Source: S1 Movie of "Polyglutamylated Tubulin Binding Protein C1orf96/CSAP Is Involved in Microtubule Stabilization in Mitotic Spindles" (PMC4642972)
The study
The authors change the level of CSAP, a protein that binds polyglutamylated microtubules, in cultured human cells (overexpression or siRNA) and examine mitotic spindles by immunofluorescence and live imaging.

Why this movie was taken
It is the control for time-lapse films of cells overexpressing tagged CSAP (TrAP-CSAP). The cells are a stable U2OS line without TrAP-CSAP overexpression; whether they received an empty tag vector is not clear from the text. GFP-α-tubulin (green) reports tubulin and microtubules; H2B-mRFP (red, appearing orange where it overlaps green) reports chromatin. Single merged panel, live widefield-type time-lapse on a BioStation IM at 37 °C, 5% CO2. One frame every 5 min, 31 frames; the printed clock runs from 4 h 05 min to 6 h 35 min (rounds 50 to 80 of a 217-round recording). The clock counts from the start of recording, not from any cell event. Scale bar 10 µm.

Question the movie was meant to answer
How do the microtubules and chromosomes of a control cell behave during mitosis, and with what timing?

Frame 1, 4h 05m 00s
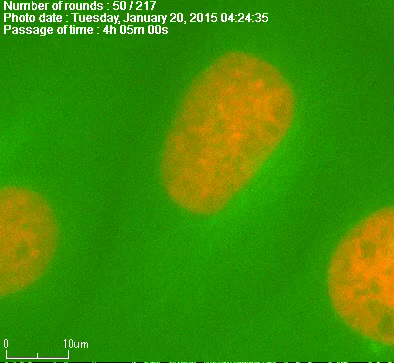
These are human U2OS osteosarcoma cells, in which two systems must cooperate to divide the genome: chromatin, reported by H2B-mRFP, and microtubules, reported by GFP-α-tubulin. In interphase, microtubules form a long-lived network through the cytoplasm while the nuclear envelope keeps tubulin away from the DNA. At mitotic entry, Cdk1 activity normally drives chromosome condensation, envelope breakdown and replacement of that network by a short-lived, dynamic bipolar spindle. The spindle checkpoint then delays anaphase until kinetochores are attached. CSAP binds polyglutamylated microtubules, so excess CSAP could disturb this changeover; this cell, without TrAP-CSAP overexpression, sets the normal course and timing.

The central cell has not yet entered mitosis visibly. Its chromatin fills a smooth-edged oval nucleus about 26 µm long, with mottled texture but no separate chromosomes, and the sharp boundary suggests an intact envelope. The large nucleus would fit G2 with replicated DNA, though size alone cannot prove it. Its two neighbours are also in interphase, with H2B-poor patches that are probably nucleoli. Tubulin is spread through the cytoplasm, somewhat richer along one flank of the central nucleus, perhaps near the centrosome. No paired asters are visible, but widefield blur would hide individual microtubules.

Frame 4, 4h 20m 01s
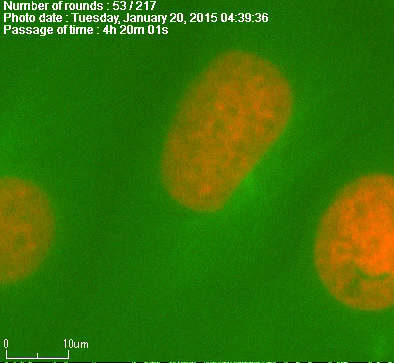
The central cell is still before nuclear envelope breakdown, but its microtubules may be starting to reorganise. Over 15 minutes the broad tubulin enrichment along one flank of the nucleus narrows to a brighter patch against a flattened, slightly indented stretch of the nuclear edge. Centrosomes in late G2 recruit γ-tubulin and nucleate more microtubules, and in other cells they often sit in such a dent, held there by dynein at the envelope. That is probably what is building here, although only one blurred focus is visible and no separated pair; the tiny fixed speck within it could be a camera artefact. The H2B texture is perhaps slightly more clumped, but this is too subtle to call prophase. The general fall in tubulin signal affects the whole field, so it does not show depolymerisation.

The brighter neighbour's nucleus shifts about 5 µm, revealing a curved H2B-poor cleft, probably an envelope fold. It remains smooth-edged, as expected for an interphase nucleus carried by its cytoskeleton or by cell migration.

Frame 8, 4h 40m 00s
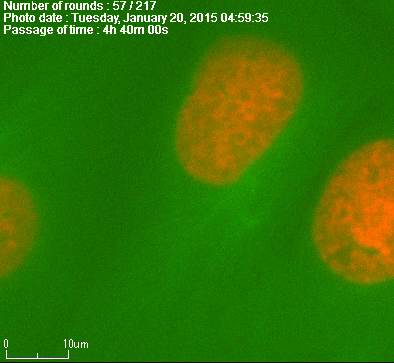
The central cell has begun to separate its two centrosomes, which suggests late G2. The single tubulin focus beside the nucleus resolves into two about 4 µm apart at 4h35 and 6 µm apart at 4h40. One stays about 2 µm from the nuclear dent; the other has moved out to about 7 µm from the envelope. In late G2 kinesin-5 normally pushes the pair apart by sliding antiparallel microtubules, and in other U2OS cells one centrosome travels much further than its partner (PMC7262599). Leaving the envelope is less usual, and nuclear movement contributes, since the nucleus travels about 3.5 µm the other way. The foci are faint, but the tiny speck that stays put while everything else moves is a camera artefact, not a centriole.

The central H2B texture is unchanged, so separation is starting before visible chromosome condensation; the nucleus only shortens slightly and gains a shallow notch, as a deformable intact envelope would allow. The neighbour's H2B is slightly more net-like, perhaps the first sign of condensation. The neighbours' nuclei shift in different directions, so stage drift alone cannot explain the movement.

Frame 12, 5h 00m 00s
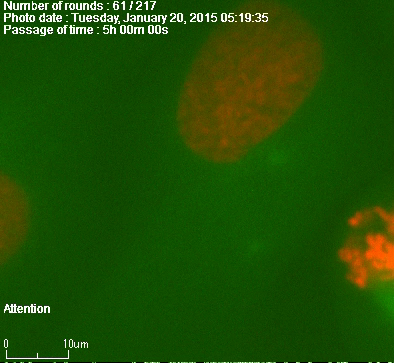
The neighbour beside the central cell, not the central cell itself, has entered mitosis. From 4h40 to 4h55 its H2B-labelled chromatin coarsens into thick strands inside a still-smooth nuclear outline, and by 4h55 a bright tubulin focus sits just outside that edge, probably a maturing centrosome nucleating more microtubules. By 5h00 the outline has gone and chromatin occupies a much smaller area as dense, separate clumps, so the envelope very likely broke down between these two frames. Tubulin is now concentrated beside the chromosomes, consistent with early prometaphase spindle assembly, although the field edge hides any second pole.

The central cell is still driving its centrosomes apart at about 0.4 µm/min: the two tubulin foci go steadily from about 6 µm at 4h40 to 10.5 µm at 4h50 and 14.5 µm at 5h00. One keeps close to the envelope while the other moves out to more than 12 µm from it, so separation is strongly asymmetric. The nucleus keeps a smooth edge, excludes tubulin and shows no clear condensation, so centrosome separation is well ahead of visible prophase. The field-wide dimming probably reflects display scaling.

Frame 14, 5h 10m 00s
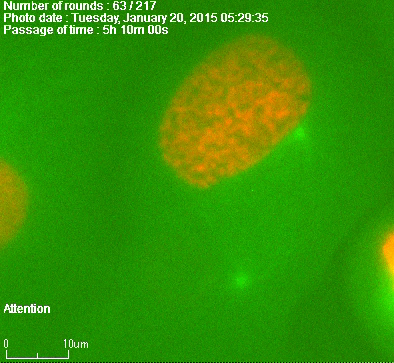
The central cell is now probably in early prophase, condensing its chromosomes while its two centrosomes go on separating. By 5h10 H2B forms thick, winding strands with clear gaps across the whole nucleus. The smooth outline and dark interior in the tubulin signal suggest the envelope is still intact, and the neighbouring nucleus at the opposite edge stays even, so display brightening alone does not explain the pattern.

The centrosomes move from about 15 to 18 to 25 µm apart and stand out better from the cytoplasm, as expected if they mature and nucleate more microtubules. Other U2OS cells often stop at about 10 µm, where forces needing microtubules and actin oppose kinesin-5 (PMC7262599), so this pair has gone unusually far. Here the nucleus shifts about 5 µm and one centrosome now touches its edge, as dynein tethering would predict, yet the other remains about 16 µm away, apparently free of the envelope.

The mitotic neighbour's chromosomes now show only as a compact mass at the field edge, so its stage cannot be read.

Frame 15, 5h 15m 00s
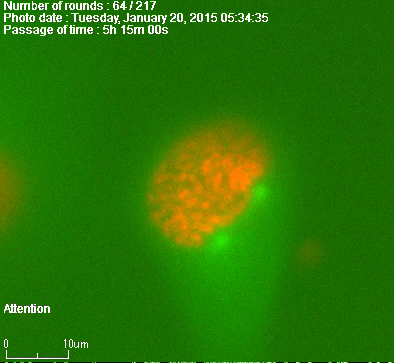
The central cell has probably reached late prophase: it is rounding up while both centrosomes are brought back against the nucleus. Cytoplasmic tubulin outlines the cell, which has drawn in from a broad, flat shape to a teardrop about 25 µm wide around the nucleus, with a tail tapering to about 10 µm. The centrosomes now sit at indentations along the same nuclear flank, and their spacing falls from about 25 to 10 µm. Dynein anchored at nuclear pores tethers centrosomes in other G2 and prophase cells (PMC2850381), and in U2OS cells separation is reversible (PMC7262599). Simple retraction may also contribute: the nucleus travels about 12 µm, toward the formerly distant centrosome.

The nucleus also shortens from roughly 27 to 22 µm, as expected if loss of adhesion lets a flattened cell become taller. The neighbouring nucleus moves far less, so stage drift cannot explain this. H2B condenses into thicker clumps and much of the outline persists, but tubulin is no longer sharply excluded from the nucleus. Light from a thicker cell could cause that, or the envelope may be starting to leak. No bipolar spindle is visible.

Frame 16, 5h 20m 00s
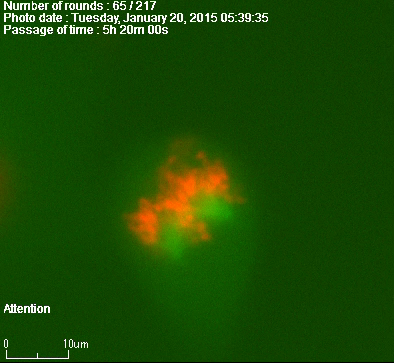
The central cell has entered prometaphase: its nuclear envelope very likely broke down between these two frames, which gives a start point for timing this control mitosis. The smooth nuclear outline is gone, and H2B now marks dense, irregular chromosome clumps with arms protruding at the margins. Tubulin is no longer excluded, as the two compact centrosomal foci have become broader, wedge-shaped asters that reach into bays among the chromosomes. Dynamic microtubules are probably growing inward and beginning to capture kinetochores, although attachments cannot be resolved.

The asters remain only about 9-10 µm apart on the same side of most chromosomes, with one chromosome lobe between them. This cell therefore lost its envelope before its centrosomes reached opposite sides. Many normal cells do this and complete separation afterwards, using kinesin-5 and help from kinetochores and chromosomes. The spindle is not yet clearly bipolar, and no metaphase plate exists. The lower overall tubulin signal is field-wide, so it does not measure loss of the interphase network.

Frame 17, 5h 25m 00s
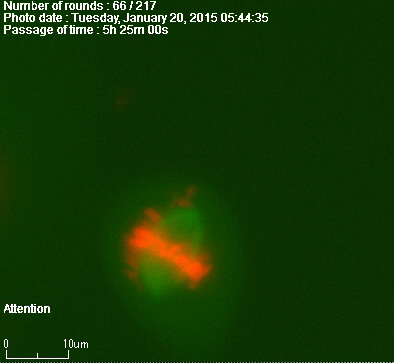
The central cell has built a bipolar spindle and is gathering most of its chromosomes at the equator, only 5 minutes after the first frame without a nuclear outline. The asters have moved from about 9-10 to roughly 14 µm apart and now face each other across the chromatin, so centrosome separation did finish after envelope breakdown. Kinesin-5 sliding antiparallel microtubules probably drives this. Each tubulin-rich half-spindle tapers toward its pole, and H2B forms a dense bar about 15 µm long, nearly perpendicular to the pole axis.

This is late prometaphase rather than completed metaphase. Several chromosomes remain off the plate: one small group lies by, or just beyond, one pole, and others flank the spindle. In other cells dynein draws such chromosomes poleward before CENP-E and chromokinesins help move them to the equator. Any unattached kinetochores should keep the checkpoint active, though attachment itself is not visible here.

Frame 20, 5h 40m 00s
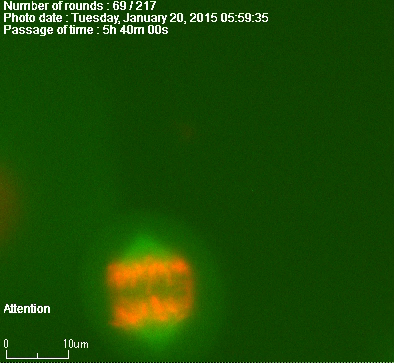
The control cell has entered anaphase, which implies that its spindle checkpoint is satisfied. By 5h30 almost all the stray chromosomes had joined the equator, and at 5h35 H2B marked a compact metaphase plate with only short arms protruding. Five minutes later two sister sets lie about 6.6 µm apart, separating at 1.3 µm/min or more on average. Underneath, APC/C-Cdc20 normally destroys securin and cyclin B, freeing separase to cleave cohesin. Shortening kinetochore fibres then pull the sisters poleward. The spindle has lengthened only from about 15 to 17.5 µm, so chromosome-to-pole movement probably accounts for somewhat more than half of the separation so far, and spindle elongation for the rest.

H2B strands still span the midzone, notably along one side. They are probably long trailing arms, though a lagging chromosome or bridge is possible. Before anaphase the spindle also rotated about 30°, probably through cortical dynein pulling on astral microtubules.

Envelope breakdown to anaphase thus took about 15-25 minutes. The brighter tubulin is field-wide and does not show added polymer.

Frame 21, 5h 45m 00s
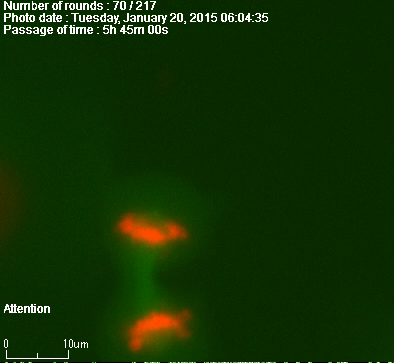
The control cell is in late anaphase or early telophase and is already cleaving. Cytoplasmic tubulin outlines the cell, which was a round body about 24 µm across in metaphase and is now two lobes about 17-18 µm wide joined by a neck of about 8 µm. The cleft is sharper on one flank than on the other, so the furrow is asymmetric. RhoA and actomyosin, positioned through centralspindlin-Ect2, normally drive it, though neither is labelled here.

The sister chromosome sets go from about 6.6 to 15.7 µm apart, at roughly 1.8 µm/min. That gap nearly equals the previous spindle length, so the spindle itself must have lengthened (anaphase B), probably by midzone sliding motors and cortical dynein pulling on the poles. H2B now marks compact plates, bowed so their ends curl poleward. No continuous strand joins them, which favours trailing arms over a lasting bridge; only a faint wisp remains near one set. Tubulin has shifted relatively from the poles to a narrow midzone column, as kinetochore fibres shorten and PRC1 probably bundles antiparallel microtubules. The overall dimming is field-wide.

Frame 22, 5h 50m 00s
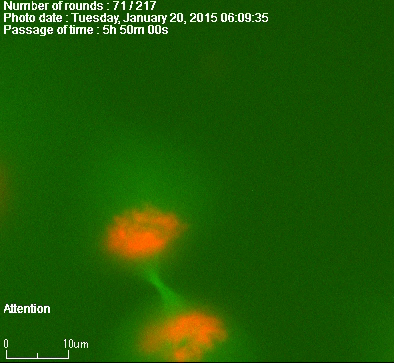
The control cell is in telophase, and its furrow has probably closed almost completely. The broad midzone column, some 4 µm wide, has become an oblique tubulin strand only about 1.5 µm across at its waist and flaring toward both daughters. Actomyosin constriction probably squeezed the antiparallel microtubules into this bundle, an early intercellular bridge. No midbody gap is resolved, and an intact strand means abscission has not happened. This supports my furrow reading, about 10-15 minutes after anaphase onset.

Chromosome separation has slowed sharply: the sets' centres move only from about 16 to 18 µm apart. The H2B masses broaden from roughly 4 to 8 µm along the division axis and show strands around paler gaps. Tilting of the disc-shaped sets, as the daughters turn around the bridge, probably explains much of this; early decondensation may add to it, and envelope reassembly cannot be seen. The bridge contains no visible H2B, which further supports clean segregation. The brighter tubulin is field-wide.

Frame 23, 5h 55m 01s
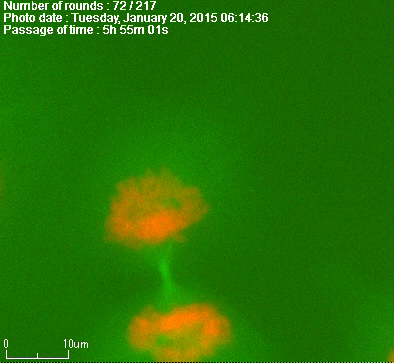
The daughters are still in telophase, and their chromosome sets are spreading into broad, hollow-centred masses while a thin microtubule bridge joins the cells. The upper set grows from roughly 12 by 8 to 16 by 12 µm. Because its long axis lengthens too, tilting alone, which I favoured before, is not enough. Early decondensation and flattening, perhaps as the daughters begin to respread, probably contribute. Both sets now show an H2B-poor gap near the middle and a denser side facing the bridge, which fits the ring-like telophase discs of other cells seen obliquely. Their ragged margins mean smooth nuclei have not formed, although envelope membranes may already be assembling unseen.

The bridge swings by some 30° into line with the daughters, so they are turning or shifting relative to each other. Its waist stays near 1.3-1.5 µm, consistent with ingression being largely finished. The tubulin strand is unbroken, without a resolved midbody gap or H2B, so abscission has not occurred.

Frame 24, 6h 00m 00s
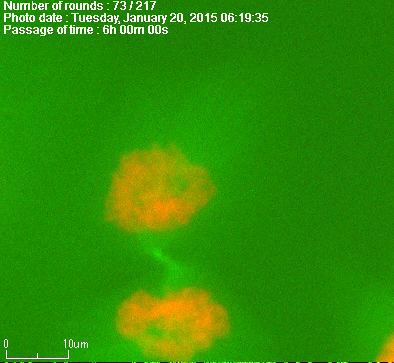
The daughters are rebuilding nuclei while still joined by a microtubule bridge. Both chromatin masses have smoother, more rounded margins, and H2B is more even: the bridge-facing dense sides and central gaps are less distinct. The upper set widens only slightly, to about 18 by 14 µm. Chromosomes are probably decondensing as Cdk1 substrates are dephosphorylated, while BAF and envelope membranes bind them into single nuclei. The still-lobed outlines suggest nuclei not yet fully expanded by import, but no envelope marker shows sealing.

The masses' centres drift from about 20 to 21 µm apart, more likely because the daughters move and respread than because the spindle keeps elongating. The bridge swings oblique again and now kinks near the lower daughter, so last frame's alignment was temporary and the bundle is not held straight by tension. Its narrow part remains about 1.3 µm wide and continuous, without H2B or a resolved midbody gap, so there is still no sign of abscission, some 20-25 minutes after anaphase onset.

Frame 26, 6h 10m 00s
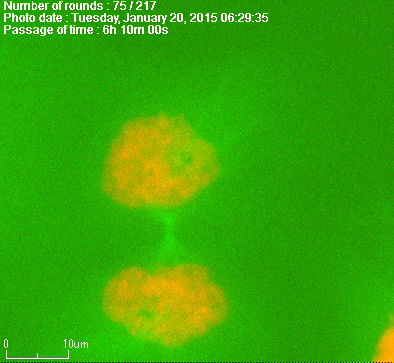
The daughter cells are enlarging their new nuclei, decondensing the chromatin and beginning to exclude tubulin from it, while a microtubule bridge still joins them. At 6h00 GFP-tubulin was about as bright within the chromatin as around it; by 6h10 both nuclei are slightly darker than their surroundings. That is the expected result of sealed envelopes with working pores, though flattening, which removes out-of-focus light, would also reveal it. The upper H2B mass grows from about 18 by 14 to 19 by 15 µm and the lower from about 18 by 12 to 20 by 13 µm. Their edges become smoother and the dense bridge-facing sides fade, as importin-driven uptake and membrane addition would predict. A small H2B-poor gap persists in each, probably left from the ring-shaped telophase disc rather than a new nucleolus.

The gap between the nuclei stays near 9 µm while their centres move from about 21 to 22.5 µm apart, so nuclear growth explains most of that increase. Their shared shift with the neighbouring nucleus is mainly stage drift.

By 6h05 the bridge lost its kink and stayed straight, so the daughters have realigned or are stretching it gently. It remains continuous, without H2B or a resolved midbody gap, so abscission has not visibly occurred 30-35 minutes after anaphase onset.

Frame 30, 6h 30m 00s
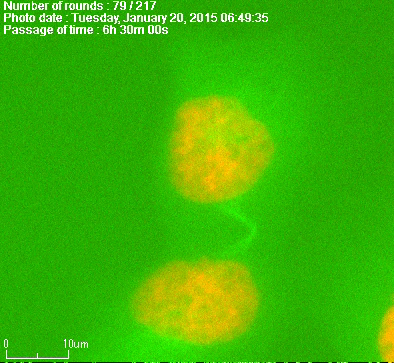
The daughters are moving as semi-independent, early G1-like cells: they first draw apart, then one retracts its rear and the bridge between them buckles. From 6h10 to 6h25 the nuclear centres go from 22.5 to 26 µm apart while the bridge tilts and thins to about 1 µm, as if stretched. A tubulin focus with surrounding fibres, probably the centrosome of a re-forming interphase array, appears beside the upper nucleus from 6h15. By 6h25 the bridge curves as the lower nucleus shifts 4 µm sideways.

In the next five minutes the upper cell's trailing edge, outlined by cytoplasmic tubulin, pulls in by roughly 13 µm. Its nucleus travels nearly 8 µm the same way and comes 2 µm closer to its sister, while the lower nucleus and neighbour shift only 1-2 µm, so this is not stage drift. Release of rear adhesion and actomyosin contraction would explain such a jump. The bridge then bends sharply, its visible path reaching about 11-12 µm. The apex could be the midbody, but no gap is resolved, and abscission is still not visible 50-55 minutes after anaphase onset.

Nuclear expansion has slowed: the lower nucleus stays near 20 by 14 µm and the upper becomes rounder, about 17 by 17 µm. The H2B-poor patches become less distinct, consistent with continued decondensation.

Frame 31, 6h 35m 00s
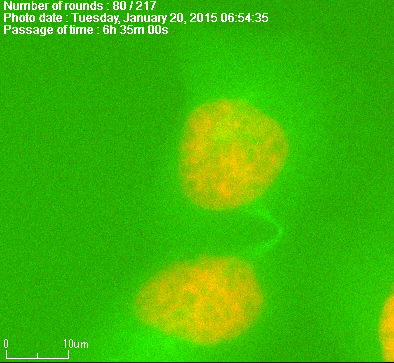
The daughters remain joined as the film ends, and their bridge is folding further although the sideways jump of the upper cell is nearly over. The upper nucleus moves only about 2 µm sideways and its trailing edge at most 1-2 µm, against about 8 and 13 µm in the previous step; the lower nucleus and neighbour barely move. The apex of the bend still travels about 4 µm, so rear retraction no longer carries it. More likely the cytoplasm or cortex in which the bundle is rooted keeps shifting, while the nuclei come 1-2 µm closer and compress a slack bridge whose visible path is about 12-13 µm.

Beside the bright apex, tubulin dims to about half along 1.5-2 µm of one arm, without falling to background. This could be a midbody gap or local thinning of the bundle, but noise and focus make it uncertain in one frame, and abscission is not visible 55-60 minutes after anaphase onset. In other human cells it often takes longer.

The upper nucleus loses its shallow notch and both enlarge only slightly, as expected for intact early-G1 nuclei. This control thus completed bipolar segregation without a visible chromatin bridge or micronucleus.

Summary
To divide its genome, this control U2OS cell replaced its interphase microtubules with a bipolar spindle, then rebuilt two nuclei. Its centrosomes were the first to change: one GFP-tubulin focus beside the smooth, uncondensed nucleus split by 4h35, and the pair moved steadily to 25 µm apart by 5h10, when H2B-mRFP showed prophase-like strands. At 5h15 the cell was rounding and both centrosomes were back at the nucleus. The envelope very likely broke down between 5h15 and 5h20, letting microtubules reach the chromosomes. The spindle was bipolar by 5h25, and chromosomes formed a compact plate by 5h35. Sister sets had separated by 5h40, as expected once the checkpoint is satisfied and APC/C-Cdc20 frees separase to cut cohesin. They moved apart at 1.3 µm/min or more, then 1.8 µm/min, through poleward movement and spindle elongation together. A visible furrow (5h45) compressed midzone microtubules into a thin bridge by 5h50. From 5h55 to 6h10 the chromatin decondensed and nuclei grew; by 6h10 they excluded tubulin again, which fits sealed envelopes. At 6h35 the daughters looked like early G1 cells but were still joined by a bent bridge.

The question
The movie answers this clearly for one cell, but only partly for control cells in general. Two separated asters formed one bipolar spindle (5h20-5h25), chromosomes aligned (5h35), and sisters segregated into two similar masses (5h40-5h55) without a visible lasting chromatin bridge or micronucleus. Envelope breakdown to anaphase took about 15-25 minutes, and anaphase to a narrow bridge about 10-15. Chromatin resembled interphase nuclei roughly 30-35 minutes after anaphase onset (6h10). Abscission was not seen by 6h35, so its timing is unknown. Five-minute sampling, no envelope or membrane marker, and field-wide brightness changes limit precision. In the three companion films of CSAP-overexpressing cells, mitosis lasts about 2 hours or much longer (over 6 hours in one) without the clean plate and anaphase seen here. That contrast is striking, but it compares single chosen cells.

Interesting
1. Centrosomes separated to about 25 µm, with one far from the nucleus (5h10), then came back to 9-10 µm around envelope breakdown and separated again by 5h25. Other U2OS cells often hold them about 10 µm apart before breakdown, separation is reversible, and microtubules and actin around the nucleus oppose it (PMC7262599). Such centring, dynein recapture or simple rounding could explain the return. The movement is fairly certain, within the limits of projected distances; the cause is a guess. Test: image centrin and a nuclear-pore marker in 3D every 30 seconds, perturbing perinuclear actin, dynein recruitment to pores or kinesin-5.

2. H2B strands spanned the early anaphase midzone, especially along one side (5h40), but no continuous strand remained at 5h45. Long arms resolving late are likely; a merotelic chromosome is possible. Test: faster imaging with CENP-A, and staining for ultrafine bridges with PICH.

3. The nuclei drew apart to 26 µm by 6h25; then one daughter retracted its rear and the bridge buckled (6h30-6h35), so its tension probably fell. In HeLa cells bent, compressed bridges go with faster abscission, and tension release precedes it by 10-15 minutes (PMC9730121). The bending is certain, the link to abscission here speculative. Test: longer filming with a membrane marker and CHMP4B, plus adhesive micropatterns that limit daughter movement.

